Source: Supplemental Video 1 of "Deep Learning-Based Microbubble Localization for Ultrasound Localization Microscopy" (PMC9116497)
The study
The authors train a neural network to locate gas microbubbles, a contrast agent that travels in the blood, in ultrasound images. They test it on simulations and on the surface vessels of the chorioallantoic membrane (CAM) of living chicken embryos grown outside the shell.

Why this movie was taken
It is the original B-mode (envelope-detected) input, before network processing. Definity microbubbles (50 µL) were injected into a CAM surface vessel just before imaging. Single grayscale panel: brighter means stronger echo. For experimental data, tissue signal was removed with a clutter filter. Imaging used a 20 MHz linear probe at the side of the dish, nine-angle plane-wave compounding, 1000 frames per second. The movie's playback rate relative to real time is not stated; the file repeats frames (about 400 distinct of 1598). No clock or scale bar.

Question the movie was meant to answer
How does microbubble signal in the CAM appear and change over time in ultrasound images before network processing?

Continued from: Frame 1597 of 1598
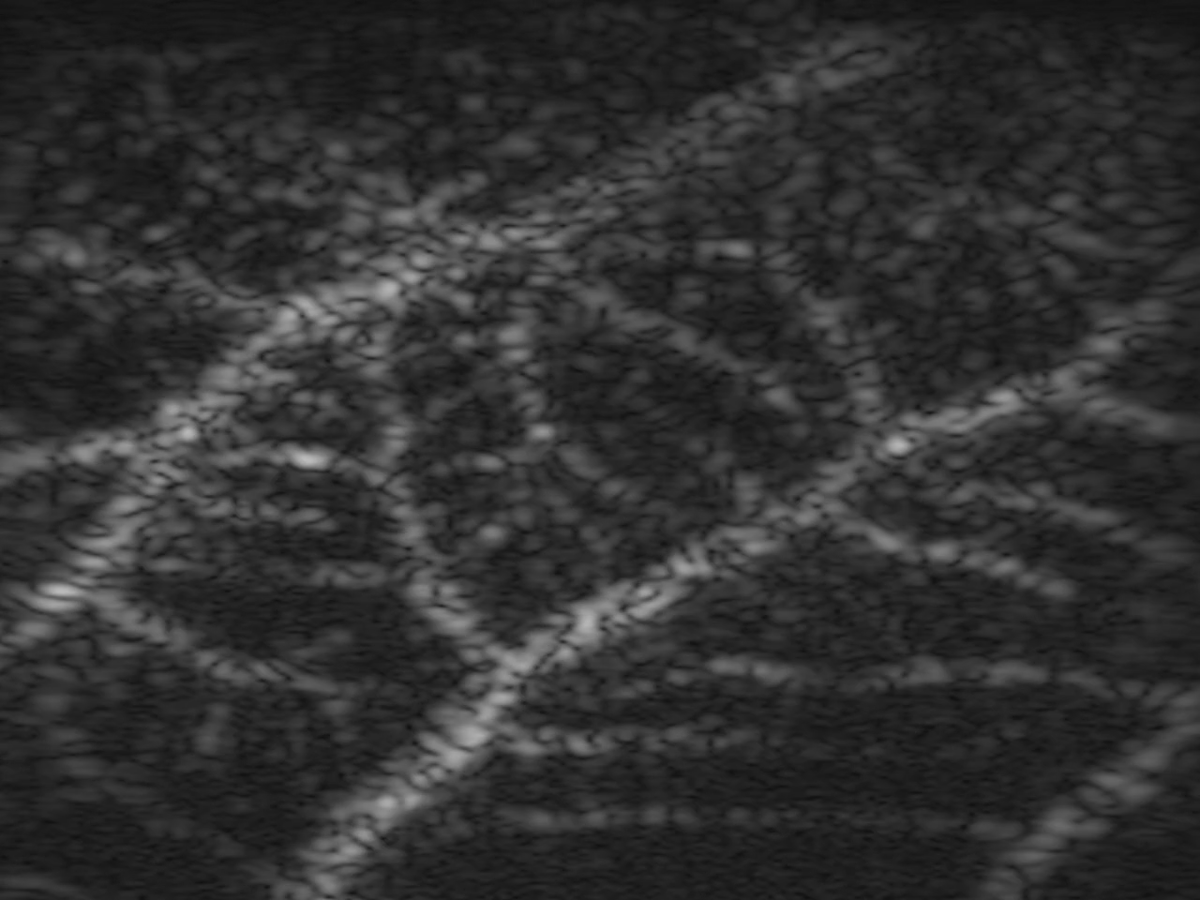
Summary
The chick embryo's heart drives blood through the chorioallantoic membrane, where capillaries exchange gas between arterial and venous trees. Lipid-shelled bubbles ride in that blood, so echoes mark perfused vessels. At frame 1 they already fill two trunks, a corner vessel and many branches, and the layout holds to frame 1597.

Bubble echoes slide along the vessels in consistent directions. They diverge from the upper trunk into its twigs and converge on the lower trunk through the connecting branch and others, so the upper trunk is most likely an artery and the lower a vein. The corner vessel also sends blood toward the lower trunk and is probably an artery. Neighbouring twigs alternate between the two trees.

Flow is pulsatile. In the fine vessels it is slowest near frames 230, 640, 1040 and 1450, and about three times faster after each upstroke. If each frame is one millisecond, the movie lasts 1.6 seconds and the rhythm is about 150 beats per minute, matching the 2 to 3 per second reported in a similar CAM recording (PMC10461750).

Patchiness in fine vessels probably reflects bubble spacing, interference and filtering, not remodelling.

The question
The movie largely answers it. Crowded bubbles in trunks give overlapping, granular echoes, while finer branches show beads or broken lines, probably single bubbles or small groups (frames 1, 473, 853, 1441, 1597). Over time, vessel courses stay fixed, trunk grain rearranges within a few frames, and fine vessels fade and return (473, 613, 1529). Echoes slide slowly in fine vessels and faster in trunks, speeding and slowing with the beat. Average brightness hardly follows the beat; only the lower trunk's deep stretch loses about a tenth of its displayed brightness between the start and frame 850. No bolus arrival or washout is visible.

It does not show what each bubble does. Overlap prevents counting, and the missing scale prevents absolute speeds. Averaged over the movie, part of the weak speckle between vessels resolves into fine feathered twigs, but true capillaries stay unresolved.

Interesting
1. Neighbouring twigs alternate roots and flow direction between artery and vein (853 to 1341), and again between the lower trunk and corner vessel (1001). This could space supply and drainage for even gas exchange. Fairly sure of the pattern; the function is a guess. Test with optical imaging of blood oxygenation along the same twigs.

2. Twigs feeding the vein speed up and slow down almost as strongly as twigs leaving the artery. The capillary bed may damp the pulse only weakly, or neighbouring pulsing vessels may impose it. Moderate confidence. Test by comparing the timing of peaks across paired twigs with an electrocardiogram.

3. The curved vessel sometimes traces almost from trunk to trunk (1149, 1529), flowing toward the vein. It could be a shunt bypassing capillaries, but its slow flow makes a venous tributary overlapping an arterial twig more likely. Low confidence in a shunt. Test with three-dimensional imaging or intravital microscopy of red cells.

